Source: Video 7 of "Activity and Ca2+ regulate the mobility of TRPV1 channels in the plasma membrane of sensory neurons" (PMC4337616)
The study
The authors image calcium entering cells through TRPV1, a calcium-permeable channel opened by capsaicin, to follow the activity and movement of channels in the plasma membrane of mouse sensory neurons and cell lines.

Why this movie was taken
It supplies a fluorescence trace for intensity analysis at one site in a HEK293T/17 cell transiently transfected with TRPV1-tagRFP. The cell is held at -40 mV by a whole-cell patch pipette that loads Fluo-5F (calcium dye, brighter when calcium rises) and EGTA (non-fluorescent calcium buffer). The bath has 20 mM calcium; 100 nM capsaicin is perfused. TIRF microscopy shows only the layer within about 100 nm of the coverslip. Left: greyscale image, presumably the dye signal, with a clock; the white ellipse presumably marks the measured site and the grey line the cell edge (neither is explained in the caption). Right: fluorescence change (ΔF/F0) against time, with a blue vertical line as time cursor. About 50 frames per second, 0 to 9.18 s. Scale bar 5 µm.

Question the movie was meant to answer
How does calcium-dye fluorescence at a single site behave over time during capsaicin exposure?

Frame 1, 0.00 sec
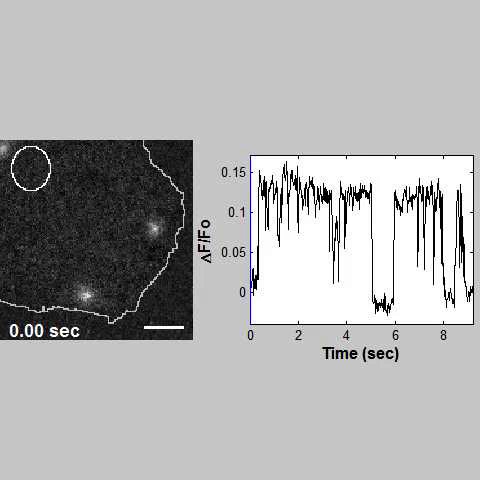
TRPV1 is a four-subunit cation channel that capsaicin opens by binding within its membrane-spanning region. Here the pipette holds the HEK cell at -40 mV with 20 mM calcium outside, so any open channel admits calcium down a steep electrochemical gradient. Fluo-5F brightens as it binds the incoming ions, while EGTA captures those that diffuse away. The dye signal should therefore stay close to the pore and fade soon after it closes, making fluorescence a local, slightly blurred readout of gating. The experiment asks how one such site behaves while capsaicin is present.

At time zero the measured site is quiet: the membrane inside the ellipse is as dim as the surrounding footprint, and the trace at the cursor sits near zero. Calcium is already entering elsewhere, at two bright, diffuse-edged spots near the cell margin and a third just beside the ellipse. These are probably open TRPV1 channels, though one frame cannot separate a single channel from a small cluster, or exclude another source. The dim membrane between them suggests that entry is sparse and well buffered. The pre-drawn trace jumps repeatedly between baseline and roughly 0.12, as expected if very few channels, perhaps one, supply this site.

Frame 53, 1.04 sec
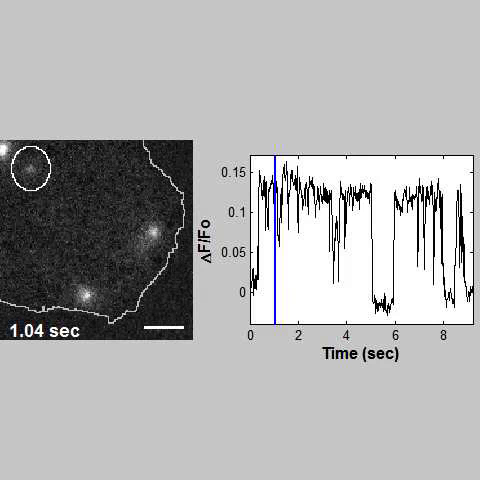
A TRPV1 channel at the measured site has probably opened and is now feeding calcium to Fluo-5F. A faint, compact spot appears inside the ellipse at about 0.34 s, after a weaker flicker at 0.30 s, as the trace jumps from near zero to roughly 0.13-0.15 within a few frames. Calcium balances its removal almost at once, so the signal forms a plateau rather than a ramp. The brief dip near 0.7 s, to about 0.08, could be a closure too short for the dye to clear, a lower-conductance state, or one of several channels closing.

Other sources also change. From about 0.70 to 0.74 s the side-margin source goes dark and the neighbour beside the ellipse dims, overlapping the dip here, yet the lower-edge source does not waver. A change in voltage or capsaicin should reach all four, so chance overlap of local gating fits better, although one such moment cannot prove independence. The side-margin source is back by 0.78 s and gains a dimmer partner about 2.5 µm inward by 0.86 s, so this region probably holds more than one source.

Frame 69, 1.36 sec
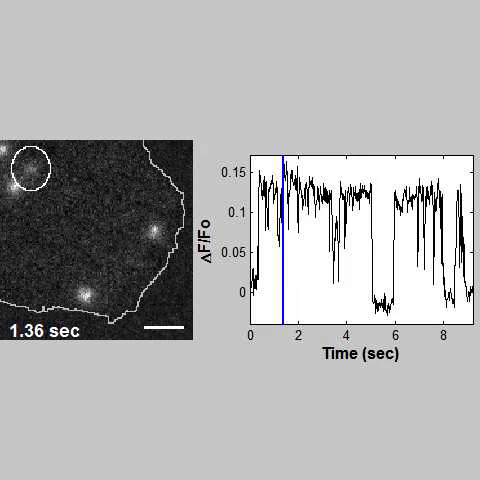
The channel or channels at the measured site partly shut and then reopen. The Fluo-5F spot falls to about half its brightness from 1.12 to 1.20 s, without disappearing, as the trace dips to roughly 0.055; it is back by 1.22-1.30 s. An intermediate level held for nearly 0.1 s may be flickering too fast for the dye to resolve, a lower-conductance state, or one of several channels closing. The lower-edge source barely changes, whereas the side-margin source blinks off at about 1.22 s just as this site recovers, so a shared change in voltage or capsaicin is unlikely. A source in the interior membrane, about 6 µm away, also flashes from 1.18 to 1.22 s.

By 1.34 s a second, brighter source has opened about 3 µm from the measured spot, at the ellipse's edge. It was dark at 1.30 s, and the central spot stays lit, so this is probably a different channel or cluster rather than one that moved. Its calcium haze may reach into the ellipse, so the trace's imminent rise to about 0.16 may not all be local. Near the side margin, the inward partner's haze has faded.

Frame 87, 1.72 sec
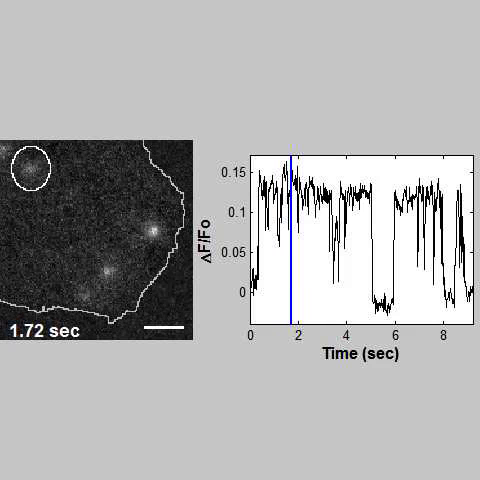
TRPV1 at the measured site stays mostly open, keeping the Fluo-5F spot lit while its neighbours change state. A brief dip to about 0.08 near 1.6 s, recovered by 1.72 s, resembles the earlier partial closures and has the same possible causes. The source at the ellipse's edge flickers but stays lit, is brightest at 1.50 s, and is gone one frame later, so its calcium-bound dye clears within about 20 ms of closure. The trace peaks, near 0.15-0.16, during this opening, so the neighbour's haze probably contributes to the rise.

Near the lower edge, another source opens by 1.58 s, about 4 µm inward from the established one. Both are lit at 1.66 s, so this is not one channel moving. The established source then drops to a faint haze by 1.72 s, probably through closure, with some calcium-bound dye still clearing, or through partial closure of a small cluster. The neighbour about 4 µm from the measured spot dims at nearly the same time, but the side-margin source stays lit throughout, again favouring local gating.

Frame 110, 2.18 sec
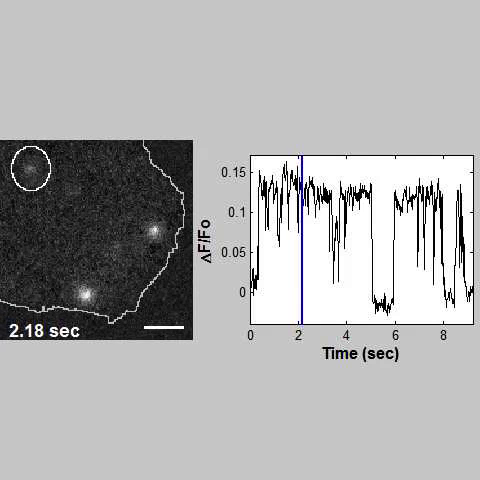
TRPV1 at the measured site remains mostly open, while the lower-edge source gates in bursts. The Fluo-5F spot in the ellipse weakens around 1.96-1.98 s, near a brief trace dip to about 0.075, then recovers. The trace stays well above zero, so this again looks like a partial or unresolved closure.

The lower-edge source, lit almost continuously until 1.70 s, is nearly dark at 1.80 s, bright at 1.88 s, dark at 1.96 s, dimly back at 2.00-2.02 s, fully bright at 2.04 s, dark at 2.10 s and bright at 2.18 s. Its return to the same place favours a stationary channel or small cluster opening and closing. Its loss within 80 ms shows that buffering and diffusion can clear the local signal quickly. The dim frames before full brightness may record openings that filled only part of a frame.

The inward neighbour also disappears by 1.96 s and briefly returns at 2.00 and 2.16 s, but stays lit at 1.80 s when the lower-edge source is nearly dark. The neighbour beyond the ellipse goes dark after about 2.06 s. With the side-margin source lit throughout, coincident local gating fits better than a cell-wide change.

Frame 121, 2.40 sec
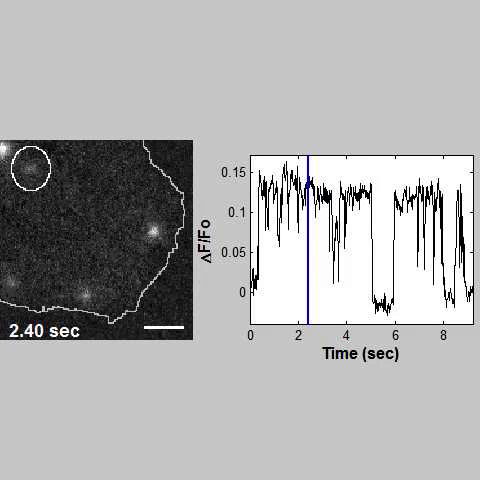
TRPV1 at the measured site stays open, its Fluo-5F spot lit and the trace mostly between about 0.10 and 0.14, while entry changes elsewhere. The lower-edge source stays lit through 2.36 s apart from a brief dip at 2.30 s, longer than its preceding bursts, then falls to a faint spot by 2.40 s. That drop within about 40 ms again points to rapid local clearance after complete or partial closure.

Two other sources light up as it fades. One is the neighbour about 4 µm from the measured spot, lit since the start until about 2.08 s; it flickers at 2.34 s and is very bright at 2.40 s, so its silence was a closure rather than a loss. The other, fainter, lies about 9 µm along the lower margin, too far for the lower-edge channel to have moved there in that time. The steady side-margin source again favours local gating.

The bright neighbour produces no large jump in the trace, so buffering probably confines most of its calcium. Brightness alone cannot count channels, because it also depends on their activity and the membrane's distance from the coverslip.

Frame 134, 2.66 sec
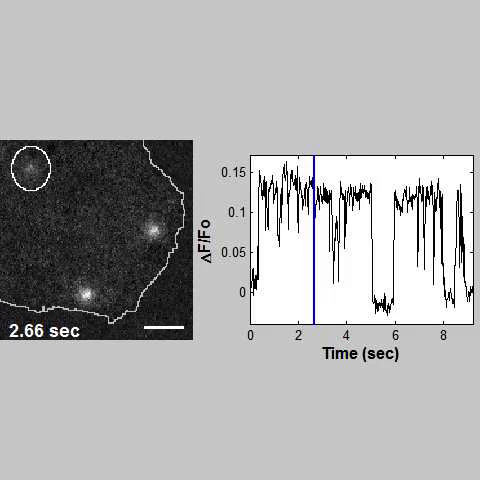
TRPV1 at the measured site stays mostly open, holding its Fluo-5F spot lit and the trace mostly near 0.13-0.14, while its bright neighbour shuts down. That neighbour flickers rather than fading smoothly: it dims at 2.46 s, brightens again by 2.54 s, and is lost between about 2.62 and 2.64 s. The final loss takes only a frame or so, as expected for local clearance after closure; the fluctuations before it could be brief closures or several channels gating. The source lies at the edge of the imaged area, so movement partly out of view cannot be excluded.

The trace settles slightly lower, near 0.12, just after the neighbour disappears, so a little of its calcium haze may have reached the ellipse.

The lower-edge source is bright again by 2.44 s and stays so through 2.66 s, its longest opening since the bursts began. The weak source farther along that margin is gone by 2.48 s. With the side-margin source still lit, these opposite changes again point to local gating.

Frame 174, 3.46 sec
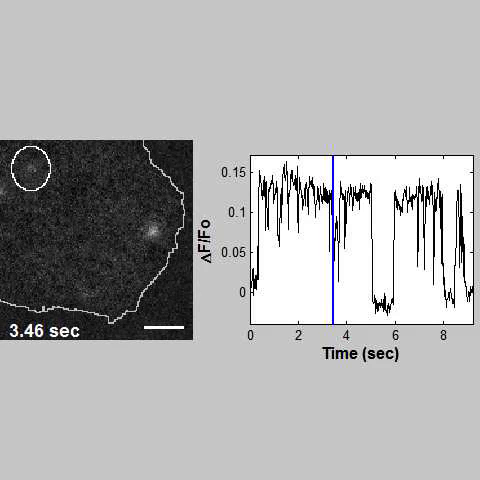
TRPV1 at the measured site ends a steady opening with its deepest closure since about 0.34 s. From about 2.7 to 3.25 s the trace holds near 0.12, then dips to about 0.05 near 3.3 s and recovers. At about 3.43 s it plunges to roughly 0.01 and the Fluo-5F spot disappears; by 3.46 s a faint spot is already back. A fall this close to baseline favours complete closure, either of one channel or of a few closing almost together, and the faint spot probably marks the start of reopening.

The lower-edge source stays bright from 2.66 through 3.38 s but is only a faint haze by 3.46 s. The near-coincident closures could suggest a shared drop in drive, but the side-margin source remains lit, if dimmer, and another faint source appears beyond the ellipse, so chance overlap fits better.

The neighbour about 4 µm from the measured spot reopens at 2.74-2.80 s and is gone by 2.92 s, with little effect on the trace. This weakens my suggestion that neighbouring haze explained the earlier small decline. The membrane between sources is no dimmer than at the start, so bleaching is also unlikely; slightly less open time within unresolved flicker remains possible.

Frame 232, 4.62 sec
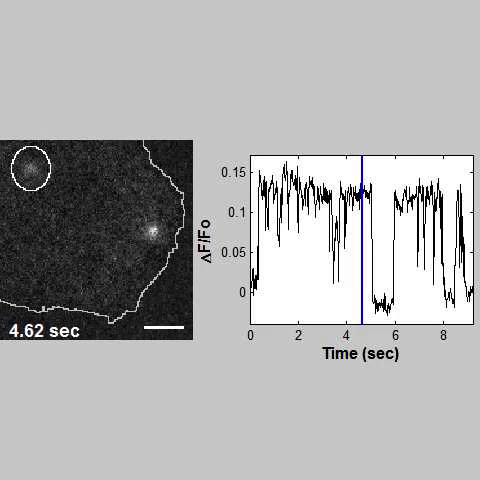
TRPV1 at the measured site passes through a brief unstable spell, then settles into a long, steady opening. After the near-complete closure just before 3.46 s, the trace recovers only to about 0.09, falls to about 0.01 near 3.63 s, and climbs to about 0.14. One shallower dip, to about 0.055 near 3.9 s, precedes a plateau around 0.12 that lasts through 4.62 s with the Fluo-5F spot lit. The incomplete first recovery lasts roughly 0.1 s, longer than the dye needs to respond, so unresolved flicker or a lower-conductance state fits better than one short opening.

Returning from near baseline to almost the same level favours one channel, or a small group gating together, over independent channels. The stable plateau also makes continuous drift a weaker explanation for the earlier decline.

The lower-edge source changes from long openings to brief flashes at the same place: weakly at 3.72 s, then at about 3.9, 4.14, 4.2 and 4.46 s, each lasting only a few frames. With the side-margin source lit throughout and capsaicin and voltage presumably shared, this contrast suggests that the lower-edge channel has entered a mode of long closures with short openings.

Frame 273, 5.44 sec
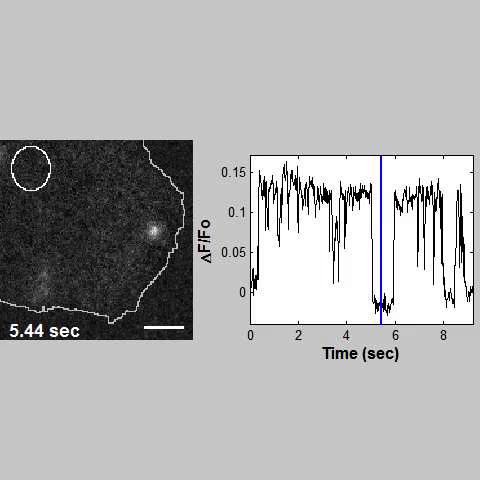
TRPV1 at the measured site shuts completely and enters its first long closed period since 0.34 s. The Fluo-5F spot is bright at 5.00 s and gone by 5.02 s, when the trace drops from about 0.125 to slightly below zero in nearly a single step, where it stays through 5.44 s. This all-or-none fall strengthens the case for one channel, or a tightly coupled group. No residual glow remains, so calcium entry has stopped. The slightly negative floor may reflect how F0 was set, because the first 0.3 s lay slightly above zero.

Just before this, at 4.98-5.00 s, a second source opens inside the ellipse, about 2 µm from the first; both are lit together and both are dark at 5.02 s. The ellipse therefore holds at least two sources, and their joint closure could be coupling or chance.

The lower-edge source flashes once more at 4.70 s. A separate source about 6 µm along that margin lights at 4.96-5.04 s and is nearly gone by 5.16 s; a faint, elongated haze, perhaps two weak, flickering sources, follows at 5.30-5.44 s. With the side-margin source steady, general desensitization or loss of capsaicin is unlikely.

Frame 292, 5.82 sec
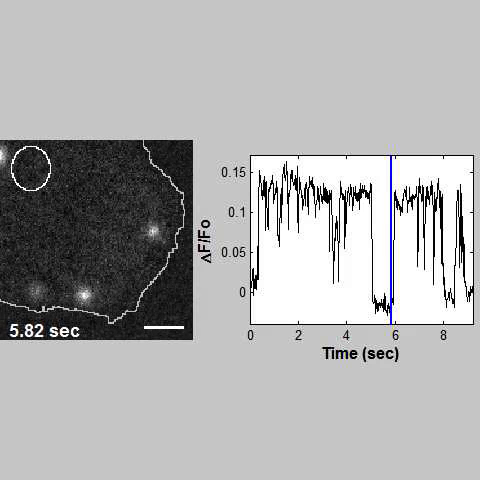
TRPV1 at the measured site remains in its long closure, now about 0.8 s, with no Fluo-5F spot at its centre and the trace near -0.02. The second source inside the ellipse, about 2 µm away, flashes alone for a frame or two at 5.54 s. It can therefore open while the measured one is shut, which argues that they gate separately; the trace barely responds, so it mainly reports the central spot.

The neighbour about 4 µm away, beyond the ellipse, brightens by 5.64 s and stays lit through 5.82 s. The trace does not rise with it, so buffering evidently confines that calcium. Membrane elsewhere is no dimmer than at the start, so bleaching is an unlikely cause of the negative floor.

The lower margin changes hands rapidly. Its elongated haze flickers until 5.70 s, then a compact source stands out at its inward end at 5.76 s. By 5.82 s that source is gone, a dim one marks the haze's other end, and the lower-edge source, about 6 µm along, has reopened brightly at its old place. Separate channels or small clusters gating independently fit better than one moving. The steady side-margin source agrees.

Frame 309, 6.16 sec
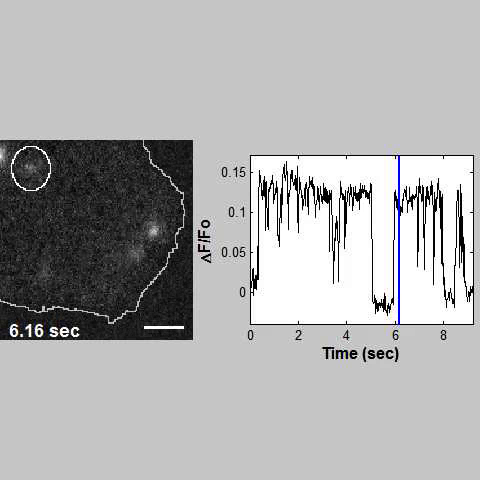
TRPV1 at the measured site reopens after about 0.9 s shut. The ellipse is still dark at 5.88 s, but the Fluo-5F spot is back by 5.94 s and the trace jumps from near -0.02 to roughly 0.125. This matches the plateau before closure and fits one channel, or a coupled group, switching fully on again. Recovery at the same place with capsaicin still present favours a long closed state over lasting desensitization or movement out of view. The trace then eases to about 0.10-0.11 by 6.16 s, perhaps because closures too brief for the dye to resolve cut the average entry.

The lower-margin sources flicker independently. The lower-edge source closes again after 5.88 s and flashes brightly at 6.12 s in the same place. Another, at the inward end of the earlier haze, peaks at 5.94 s, vanishes by 6.00 s and returns dimly. Such returns favour stationary channels or clusters. Beside the persistent side-margin source, a weaker one emerges by 6.16 s, about 3.5 µm away; both are lit, so they are separate.

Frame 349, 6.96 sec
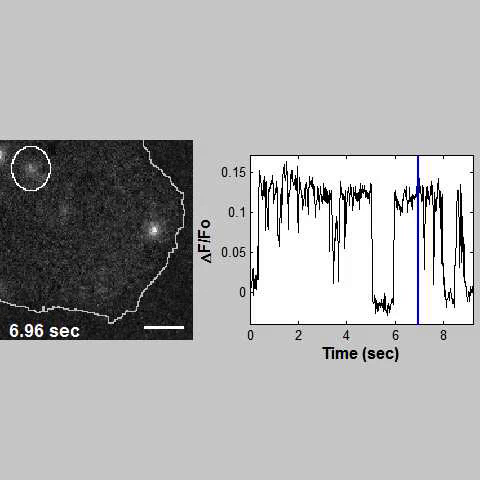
TRPV1 at the measured site stays mostly open, keeping its Fluo-5F spot lit while the trace recovers from about 0.10-0.11 to 0.12. Because the level recovers, bleaching alone cannot explain the earlier sag; changing open time within unresolved flicker remains possible. At 6.90 s the spot disappears and the trace plunges to about 0.03, yet the spot is returning by 6.92-6.94 s and fully lit at 6.96 s. This is probably a full closure of about 20-40 ms that ended before all the calcium-bound dye cleared, although a lower-conductance state is possible.

A source also flickers in the interior membrane, about 7 µm from the measured spot, from 6.62 s onward: it is clear at 6.82 s and faint at 6.96 s. It may be a flickery channel or small cluster, and again shows that entry is not limited to the margin. The side-margin source's weaker partner is gone by 6.30 s. The lower-edge source flashes at 6.32-6.36 s, together with the weak source at the old haze's inward end. The steady side-margin source again favours local gating.

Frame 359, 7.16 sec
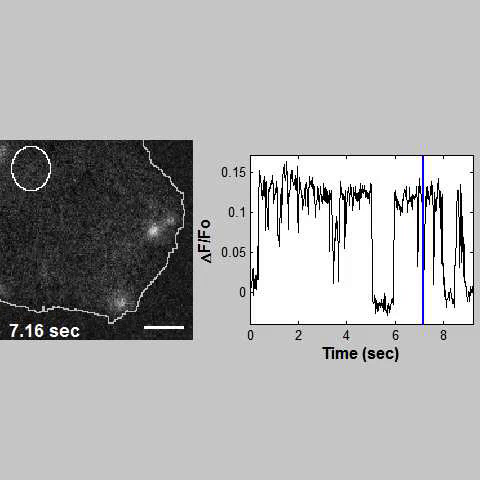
TRPV1 at the measured site has closed again after about 0.2 s of steady entry. The Fluo-5F spot is lit through 7.14 s but lost in the background by 7.16 s, and the trace drops sharply to about 0.03, with its plotted minimum near 7.2 s. At this plot's time resolution the two agree. Because the signal can clear within one or two frames, a full closure too brief for the trace to reach its floor fits best, though a lower-conductance state remains possible.

A shared loss of drive is unlikely. The neighbour beyond the ellipse dims only slightly, the side-margin source stays bright, and a second one opens about 2.5 µm nearer the edge. A lower-margin source, about 5 µm from the lower-edge one, which stays dark, is clear from 7.08 s onward. The weak interior source disappears by 7.02 s, consistent with a flickery channel or cluster. These opposite changes again favour independent gating.

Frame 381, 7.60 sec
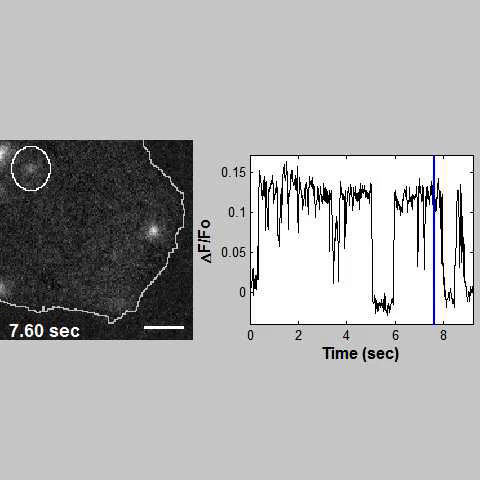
TRPV1 at the measured site reopens within about 40 ms of the last closure, and entry stays near its usual level. The Fluo-5F spot is back by 7.20-7.24 s and the trace returns to about 0.12-0.13. At 7.56 s the spot vanishes as the trace plunges to roughly 0.01, begins to return at 7.58 s and is fully lit again by 7.60 s. This fits a complete closure of only about 40 ms. Three such deep dips since about 6.9 s suggest that brief closures have become more frequent, though so few events could be chance.

Beyond the ellipse, the neighbour brightens from about 7.30 s, dips at 7.56 s and is bright again at 7.60 s without a matching rise in the trace. The second source near the side margin closes by 7.24 s. The compact lower-margin source is also dark then, but returns at the same place from 7.36 s and is clear at 7.54-7.58 s. A faint interior source flashes at 7.38 s about 7 µm from the measured spot, probably the earlier one reopening. The main side-margin source stays open throughout, so local gating still fits.

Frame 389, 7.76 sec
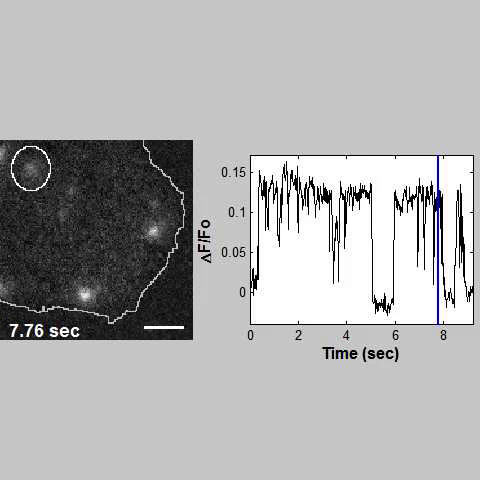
TRPV1 at the measured site stays open after its brief closure, keeping the Fluo-5F spot lit and the trace around 0.10-0.12. The return to nearly the same level again fits one channel, or a coupled group, reopening fully.

Entry now spreads to other membrane sites. By 7.66 s, weak sources emerge in the interior, and from 7.70 s they resolve into a pair about 3 µm apart, 6-7 µm from the measured spot. The latest interior flashes lie at the farther one and the early flash near 1.2 s at the nearer, so both seem to be stationary sites.

The lower-edge source reopens at 7.70 s in its original place and persists, its first sustained opening since about 3.4 s. A dim source at 7.66-7.68 s lies about 2 µm away; membrane diffusion could hardly cover that in 20 ms, so separate channels or clusters fit better. The side-margin source dims at 7.66 s and recovers by 7.68 s, probably a very brief closure, and by 7.76 s a weak source glows about 3 µm from it. With the measured site unaffected, independent gating still fits.

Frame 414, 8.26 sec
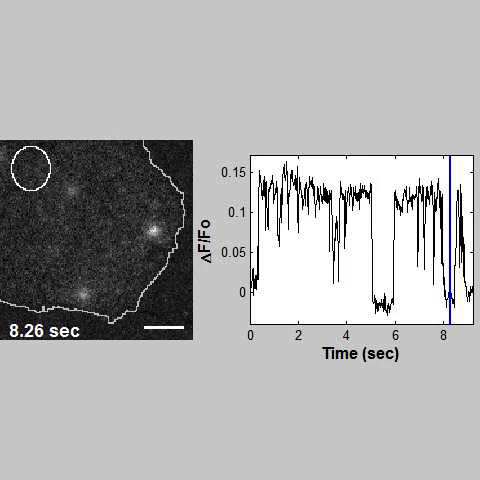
TRPV1 at the measured site shuts fully again, entering its second long closure after about 2 s of mostly open time. It stutters shut: the Fluo-5F spot is lit at 7.84 s, nearly gone at 7.86-7.88 s, bright again at 7.90-7.92 s and then fades to nothing by about 8.00 s, and the trace stays between about 0 and -0.02 through 8.26 s. It falls less abruptly than near 5 s because a brief reopening interrupts the closure, perhaps with others too short to resolve. Two channels closing in turn is possible, but the reopening reaches full height, which makes that less likely. The floor is no lower than before, which weakens progressive bleaching as the cause of the negative values.

The nearer of the interior pair brightens to a strong source by 7.92 s while the measured spot is also lit, so it is not this channel relocating. It nearly vanishes by 8.00 s and returns dimly at 8.10 and 8.26 s. The lower-edge source goes dark at about 7.98 s, recovers by 8.02 s, then weakens at 8.26 s. The side-margin source stays bright, so independent flicker fits better than a shared loss of drive.

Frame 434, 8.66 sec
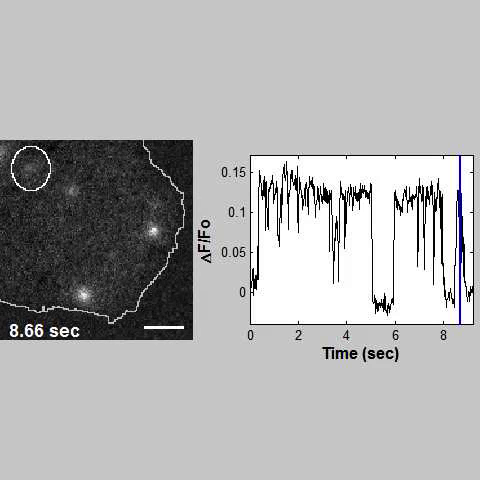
TRPV1 at the measured site reopens after about half a second shut. The ellipse is dark through 8.46 s, the Fluo-5F spot is back by 8.52 s, and the trace climbs to about 0.13 near 8.6 s. The climb takes roughly 0.1 s, slower than earlier jumps, perhaps because unresolved closures interrupt it. Reaching the usual level again favours one channel, or a coupled group. By 8.66 s the spot has weakened and the trace has begun swinging between about 0.03 and 0.13, so this opening is unstable. In other work, calcium entry desensitizes TRPV1; full-height reopening argues against lasting desensitization here, but not against a gradual fall in open time.

The interior source is bright at 8.32 s, nearly gone at 8.40 s, back at 8.46 s, dark at 8.52 s and lit again by 8.60 s alongside the measured spot, so the two are separate. The lower-margin source dims briefly at 8.46 s, while the side-margin source stays bright, again fitting independent gating.

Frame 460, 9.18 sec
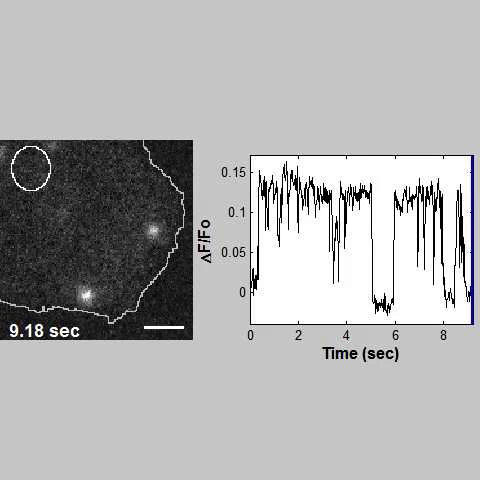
TRPV1 at the measured site ends its brief, unstable opening and closes again. The Fluo-5F spot returns to full brightness at 8.68-8.70 s, is weak but present at 8.74 s and gone by 8.84 s, while the trace falls unevenly to near zero by about 9.0 s and stays there to the end. Flickering with progressively less open time would explain this better than one clean closure.

Nearby, the interior source strengthens at 8.92 s, peaks near 9.00 s, is barely visible at 9.10 s, flashes again at 9.14 s and is gone by 9.18 s. Its peak leaves the ellipse dark, so its calcium stays local. Both margin sources remain lit, again arguing against lost capsaicin or voltage. The membrane between sources is now somewhat brighter than at the start, while the coverslip outside the cell is not, so calcium may be slowly gaining on EGTA, or dye may still be filling the cell.

Over the recording, this site switches mainly between closed and about 0.12, as expected for one channel or a coupled group, although fluorescence alone cannot count channels. Its main open periods shorten from nearly 5 s to 2 s to about 0.3 s. This could reflect calcium-dependent desensitization, but three periods cannot exclude chance.

